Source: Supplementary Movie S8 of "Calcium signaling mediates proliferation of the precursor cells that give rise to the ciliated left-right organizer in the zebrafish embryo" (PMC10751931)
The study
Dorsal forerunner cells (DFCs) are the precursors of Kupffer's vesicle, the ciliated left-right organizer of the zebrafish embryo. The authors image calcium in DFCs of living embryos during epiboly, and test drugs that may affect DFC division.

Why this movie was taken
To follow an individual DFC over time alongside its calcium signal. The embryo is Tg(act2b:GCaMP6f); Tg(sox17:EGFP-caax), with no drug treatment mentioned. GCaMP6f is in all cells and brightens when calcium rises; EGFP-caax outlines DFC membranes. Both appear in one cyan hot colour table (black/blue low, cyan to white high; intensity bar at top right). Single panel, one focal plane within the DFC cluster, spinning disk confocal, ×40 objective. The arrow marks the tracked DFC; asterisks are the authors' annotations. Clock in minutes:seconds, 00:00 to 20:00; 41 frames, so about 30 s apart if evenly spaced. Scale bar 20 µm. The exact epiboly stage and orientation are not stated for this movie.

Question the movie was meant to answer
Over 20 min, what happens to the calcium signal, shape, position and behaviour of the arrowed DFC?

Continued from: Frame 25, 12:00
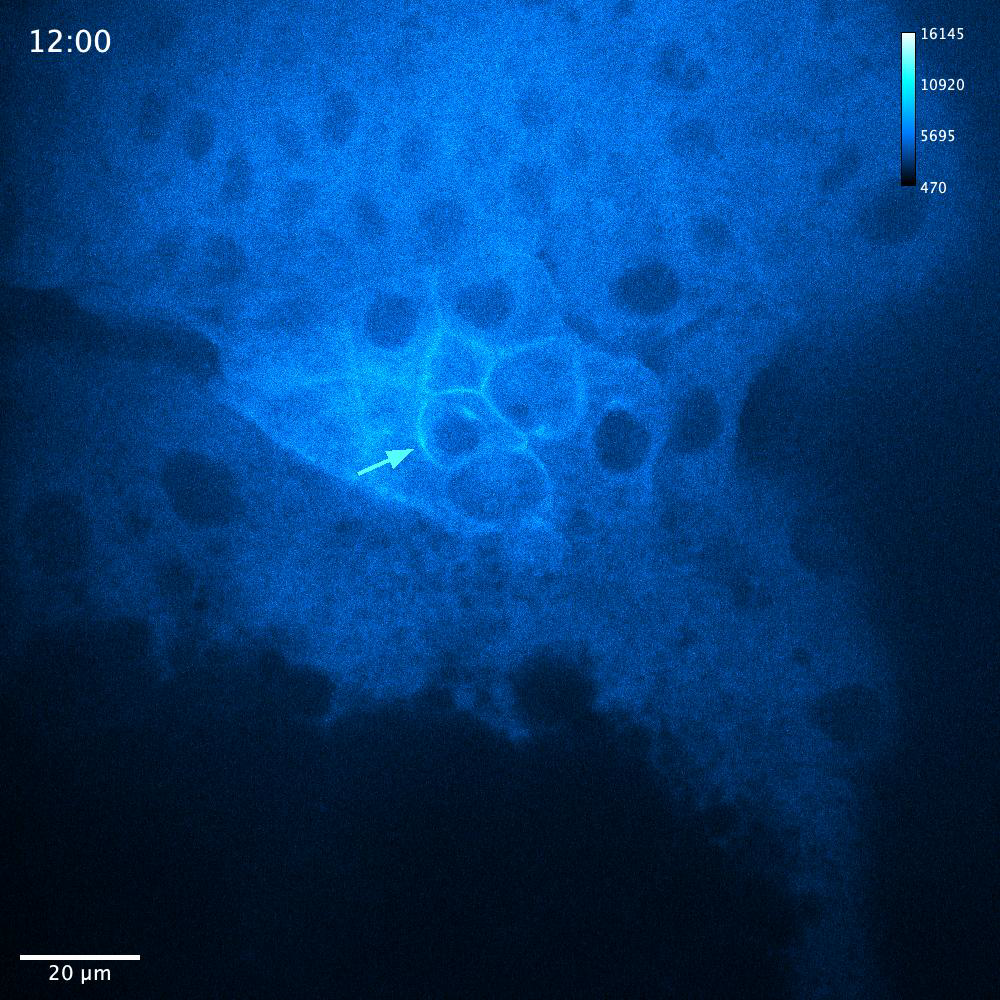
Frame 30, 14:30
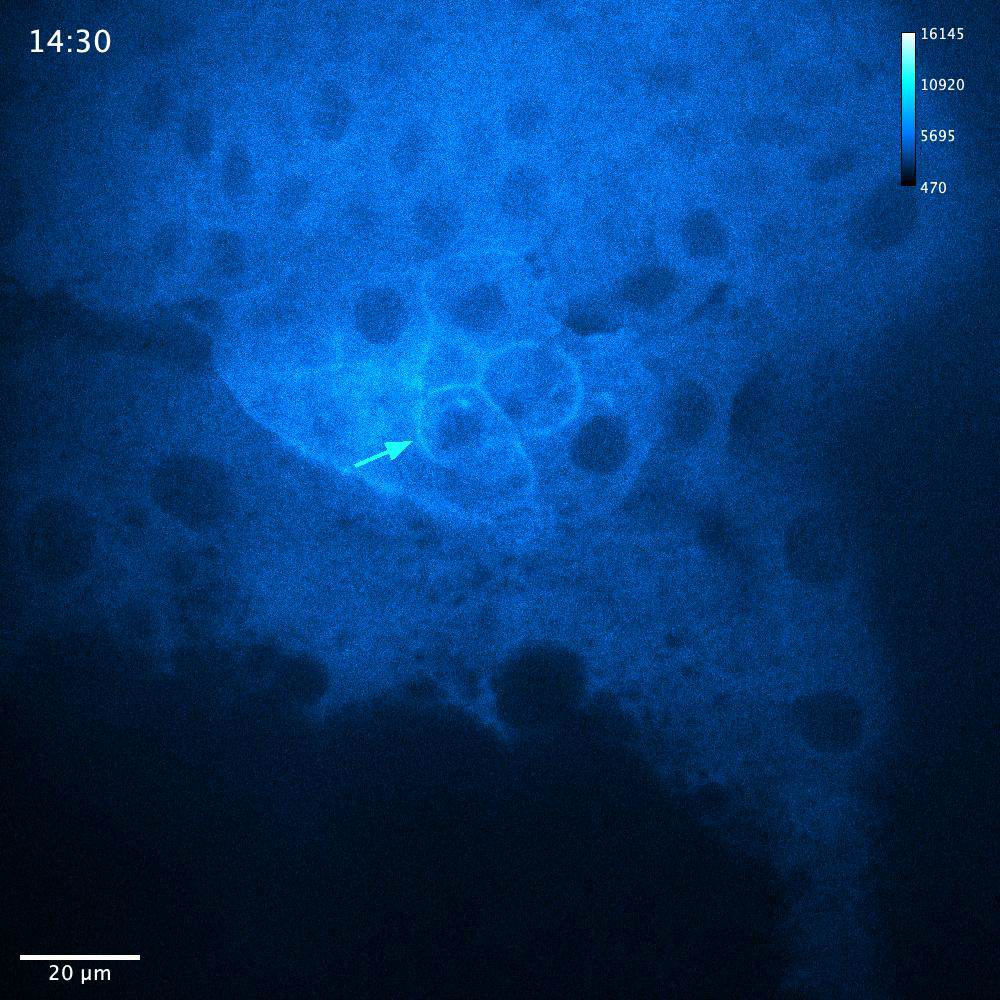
The arrowed DFC stays calcium-quiet through 14:30, 6 min after its last observed pulse and the longest pause so far, so its spiking is irregular. Adjoining DFCs are quiet too, and no flare lights the yolk-facing side.

What changes is the packing. From 13:30 the EGFP-caax border between the arrowed cell and the round DFC is hard to follow, and the notch where they met the third cell smooths into a continuous arc around both. The round DFC's profile had already narrowed from about 18 to 15 µm by 13:00 while the third cell's widened from 13 to 16 µm, so the cells are probably sliding over each other, or the section is creeping in depth, and their shared membrane has tilted relative to the plane. Fusion or an incomplete division cannot be excluded, but a lost line in one plane is weak evidence. The arrowed nucleus is sharp at 14:00 and blurrier at 14:30, without rounding or a furrow.

The bleb-like lobe on the yolk-facing side is clearest near 12:30 and fades by 14:00 to 14:30, as a retracting or out-of-plane protrusion would. A neighbouring nucleated DFC keeps the bright streak beside its nucleus that it has shown since early in the movie, supporting a stable perinuclear Golgi or endosomal membrane pool. A gap widens at the cluster's edge by 14:00, suggesting that adhesion there loosens locally.

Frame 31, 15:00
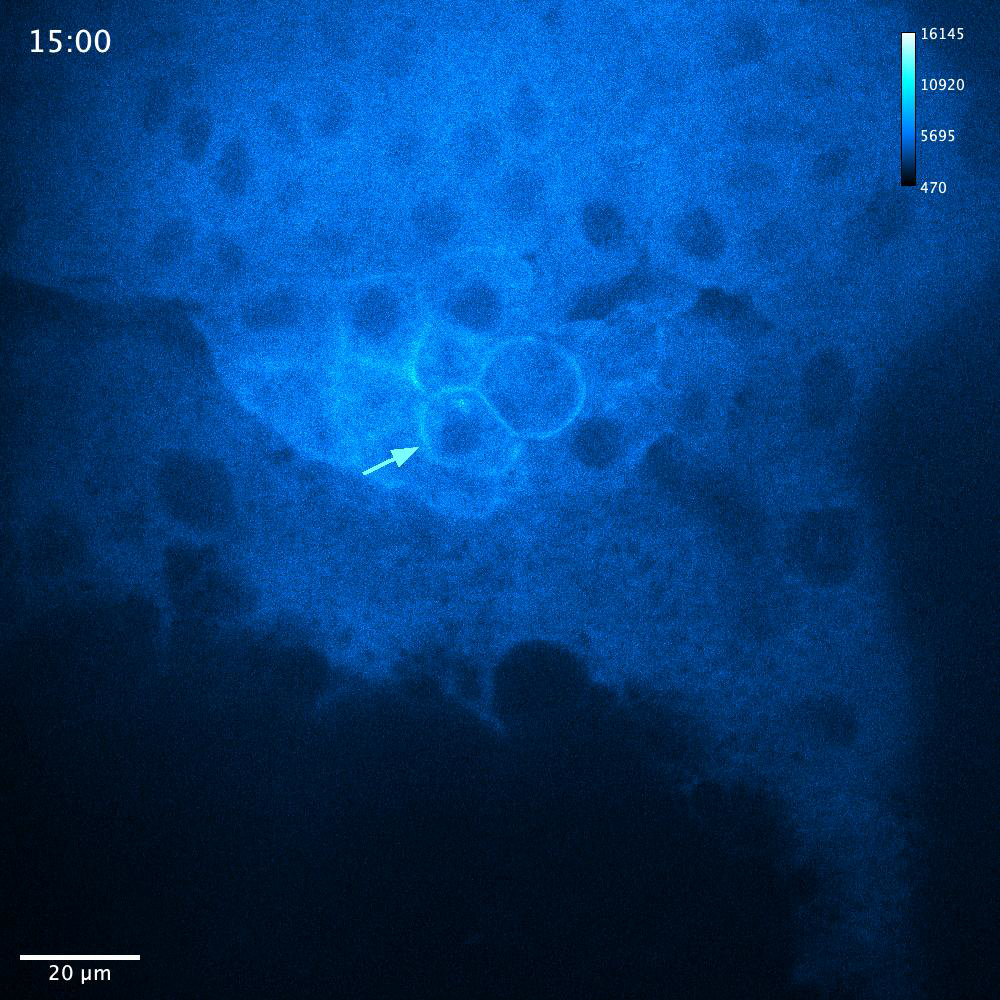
The arrowed DFC stays calcium-quiet, now 6.5 min after its last observed pulse, with its cytoplasmic GCaMP6f near that of its neighbours. It keeps a distinct nucleus with the bright spot beside it, so it still looks like an interphase cell.

What changes is probably the depth being viewed. Nuclei appear and disappear across the surrounding tissue within this one interval, and the bleb-like lobe on the yolk-facing side is gone. The third cell's EGFP-caax outline closes into a complete circle about 16 µm across, with even cytoplasm and no clear nucleus. It has been nearly circular since about 04:30 and widened gradually, so this small step fits a section nearer its equator better than a sudden rounding. Mitosis, in which cortical tension rises and the nuclear envelope breaks down, remains possible, but more than 10 min of roundness without a furrow argues weakly against it.

The same shift could explain why the long arc around the arrowed cell and the round DFC now ends closer to the arrowed nucleus. The round DFC has probably slid partly out of plane, which weakens the case for fusion. A dark gap opens more widely at the cluster's edge, through loosened contacts or the new depth.

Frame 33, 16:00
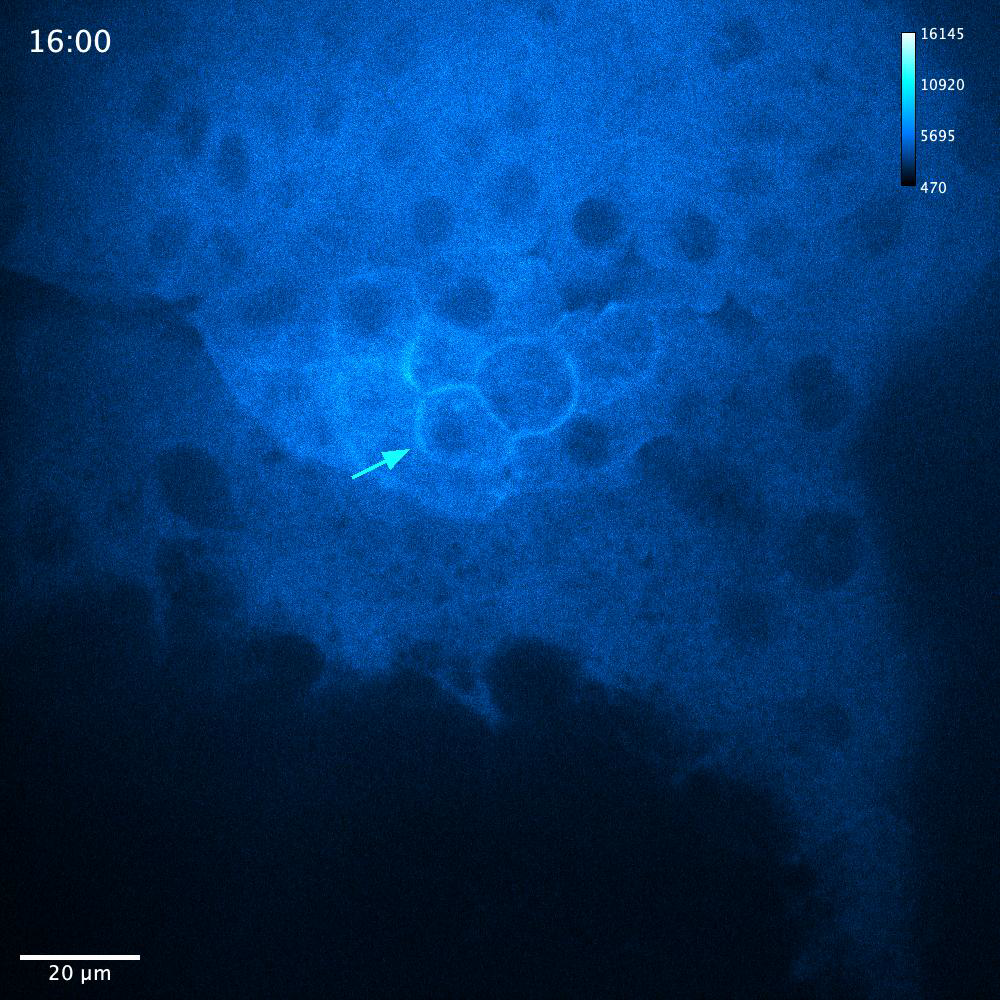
The arrowed DFC remains calcium-quiet, 7.5 min after its last observed pulse, and its cytoplasmic GCaMP6f stays near that of adjoining DFCs. Its nucleus is fainter by 16:00 but still present, and the cell neither rounds up nor forms a furrow. At 15:30 EGFP-caax closes around this cell alone, tapering to a point beneath the third cell, which further weakens the case for fusion with the round DFC. Its lower border fades again by 16:00, probably because that membrane is tilted or near the edge of the section. A shift of about 1 µm is partly shared by surrounding nuclei, so it is mostly drift rather than the cell's own migration.

The third cell stays nearly circular without a clear nucleus or furrow, compatible with mitotic rounding but not proof of it. Beyond it, a DFC shows lobed edges facing the gap, which narrows by 16:00. The lobes are probably blebs: DFCs at the cluster boundary are known to send bleb-like protrusions toward adjacent mesoderm and pull them back on contact, through Eph/ephrin repulsion that keeps the two tissues apart (PMC4958335). Whether these touch or retract is not resolved here, and a changed depth could also narrow the gap.

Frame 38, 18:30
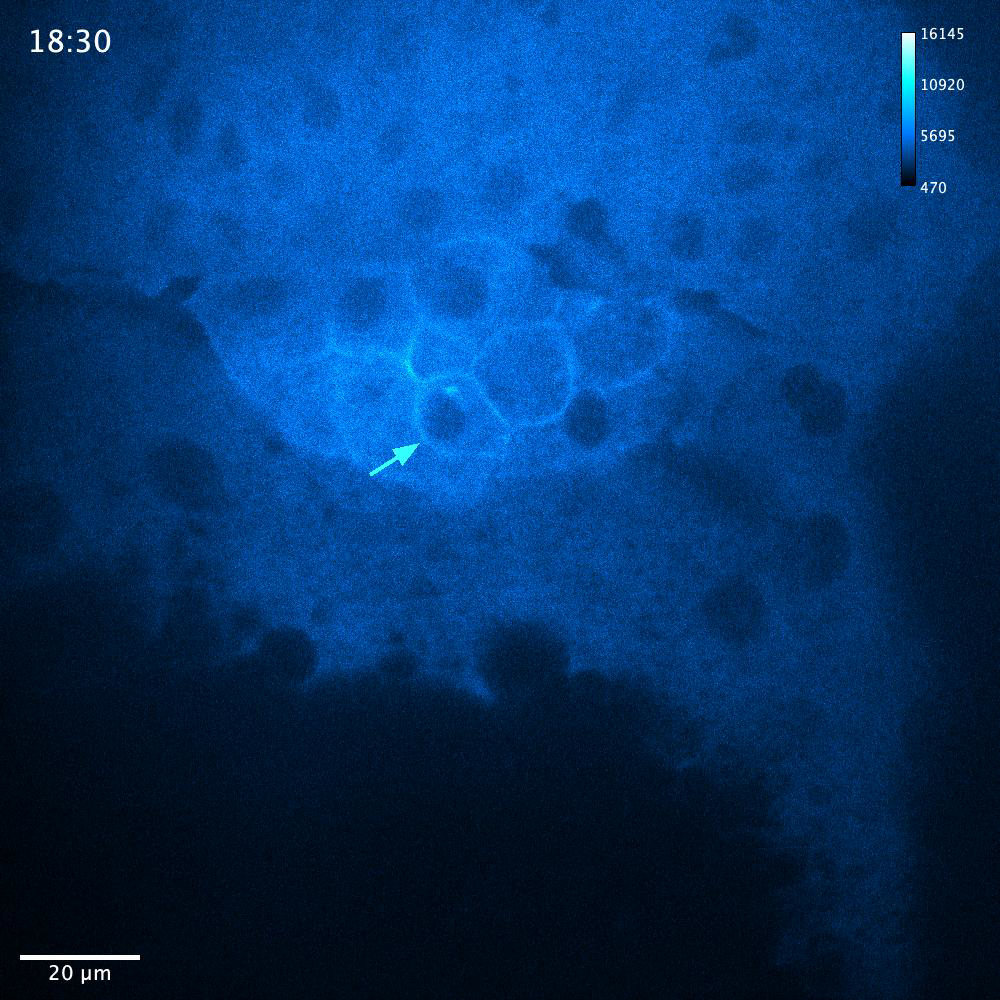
The arrowed DFC stays calcium-quiet through 18:30, 10 min after its last observed pulse, so its spiking has probably slowed or stopped, though pulses shorter than 30 s could be missed. Its nucleus, blurred at 16:00, is a sharp dark disc by 17:30. By 18:30 a bright streak caps it on the side away from the yolk. The streak intensifies while the cytoplasm stays quiet, again favouring EGFP-caax on Golgi or endosomal membrane. The cell is still in interphase, with a tapered outline and no furrow.

The third cell keeps its nearly circular outline, about 16 µm across, with no visible nucleus or furrow. It has now been round for some 14 min, so if it were dividing, a furrow would be expected soon; a cell sectioned away from its nucleus is an equally good reading. The lobed DFC beyond it becomes smooth and rounded, as if its blebs had retracted, and several neighbours gain EGFP-caax outlines. A section shift probably contributes to both changes. The cluster's roughly 2 µm displacement is largely shared by surrounding structures, so it shows no independent migration.

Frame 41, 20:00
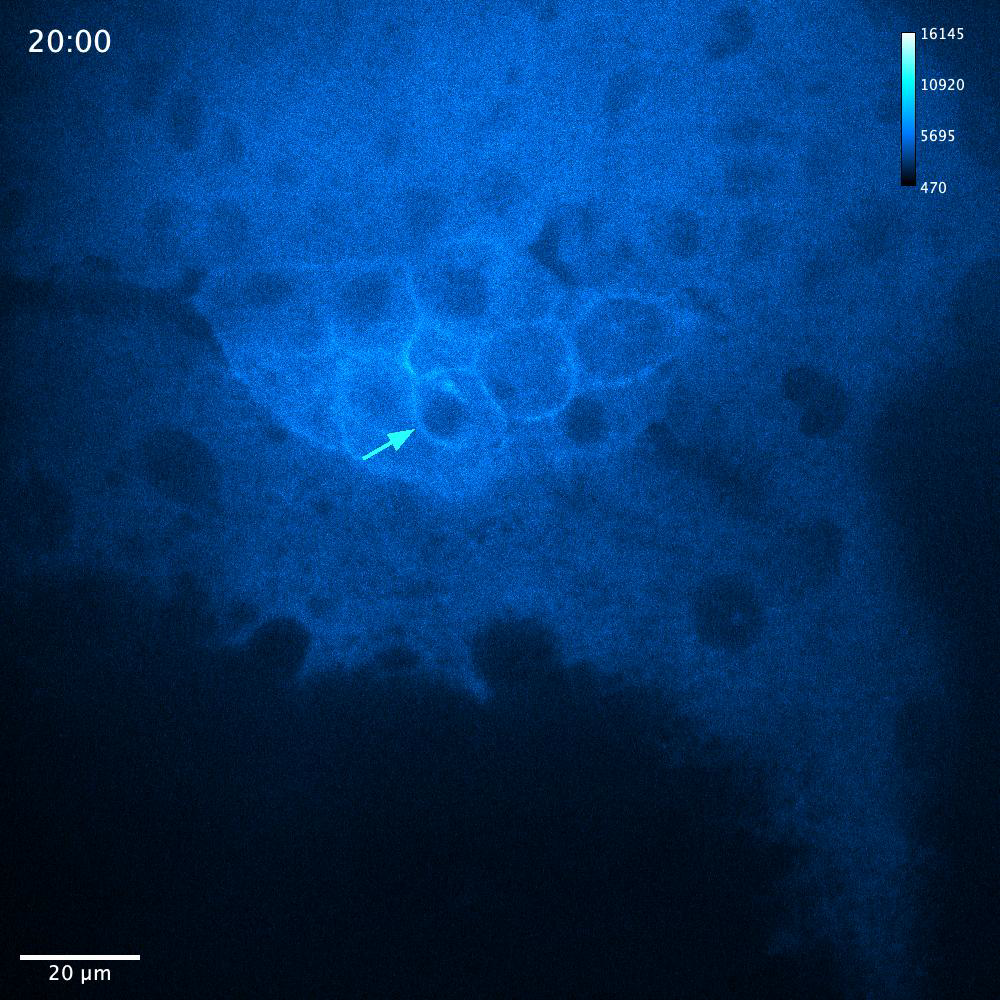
The arrowed DFC ends the movie calcium-quiet and undivided. Its cytoplasmic GCaMP6f stays near that of its neighbours through 20:00, 11.5 min after the last observed pulse. Its three sampled transients, at about 00:00, 05:00 and 08:30, therefore fall in the first half. Its signalling state or store filling may have changed, but the later section shift could also matter. Its nucleus persists and no furrow forms, so within 20 min these spikes are not followed by division; a later division remains possible. Far outside the cluster a small, faint signal appears at 19:30 only, probably another brief calcium rise in a superficial cell, so the tissue has not simply fallen silent.

EGFP-caax beside the nucleus stays concentrated, supporting a stable Golgi or endosomal pool. The yolk-facing border hugs the nucleus more closely by 20:00, through reshaping or a tilted membrane, while the cell barely moves.

The third cell is still nearly circular and undivided, more than 15 min after it first looked round, which weakens the case for mitosis without excluding it. Gaps at the cluster's edge shrink, consistent with renewed packing or a changed depth.

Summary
Dorsal forerunner cells (DFCs) adhere as a cluster, yet each can run its own calcium signal. The arrowed DFC raised cytosolic calcium at 00:00, 05:00 and 08:30, by roughly 2-fold, 1.4-fold and 1.2-fold as sampled. Each rise filled the cytoplasm, stopped at the EGFP-caax border and was near baseline in the next 30 s sample. Such pulses probably reflect store release followed by pumping, perhaps with calcium entry; the movie does not identify the source. Adjoining DFCs did not respond, and no wave was seen. From 09:00 to 20:00 no further pulse was sampled in this cell. Flares recurred at one site beside the yolk-facing edge (01:00, 04:30, 07:30); a broader one at 11:00 lay about 30 µm away, and a large cell outside the cluster fired at 11:30. Meanwhile contacts kept adjusting: small gaps closed and reopened, a bleb-like lobe stood out on the yolk-facing side from 11:30 and was gone by 15:00, the round neighbour's profile shrank until it faded after 13:30, and a third cell, nearly circular from 04:30, widened from 13 to 16 µm. Some of this is probably a shift in section depth. No DFC was seen to divide.

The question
The movie answers it partly. The arrowed DFC's calcium pulses repeatedly and then goes quiet: high at 00:00, 05:00 and 08:30, low at 00:30, 05:30 and 09:00, and low through 20:00. Onset, peak and briefer spikes are unresolved at 30 s. Its outline goes from compact to tapered, although one plane cannot separate reshaping from tilt. It ends about 9 µm from its starting position; deep cells and the near edge of the cluster shift by 8 to 9 µm in a similar direction, so this is mostly collective movement or drift. A nucleated DFC on the far flank moves about 17 µm the same way and comes some 7 µm closer, suggesting that the cluster compacts. The arrowed cell keeps a nucleus and most contacts, with no sustained rounding, furrow or division. The pulses are therefore not followed by division within 20 min; a causal role is untested.

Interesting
First, calcium events also arise outside the DFCs. The cell firing at 11:30 is probably enveloping layer, and may have fired weakly at 01:00; the 11:00 flare may share that origin, while the recurrent flares could come from an enveloping cell or yolk cytoplasm. The events are clear; their sources are uncertain. Fast volumetric imaging with an enveloping-layer membrane marker would identify them and test whether they precede DFC pulses more often than chance.

Second, EGFP-caax gathers beside the arrowed nucleus from about 08:00 and caps it away from the yolk by 18:30; another DFC shows such a streak for much of the movie. This could be Golgi or recycling endosomes, hinting at cell polarity before ciliogenesis. I am moderately confident that it is internal membrane, and unsure about polarity. Golgi, Rab11 and centrosome markers would test both.

Third, two DFCs look round without a clear nucleus for more than 10 min, yet neither forms a furrow. In the companion movie of a dividing DFC, the cell loses its nucleus after a nuclear calcium rise, rounds to about 21 µm and splits some 12 min later. The two cells here are smaller and one stays round for over 15 min, so an off-nucleus section is the likelier reading. Confidence in mitosis is low; H2B imaging in three dimensions would decide.

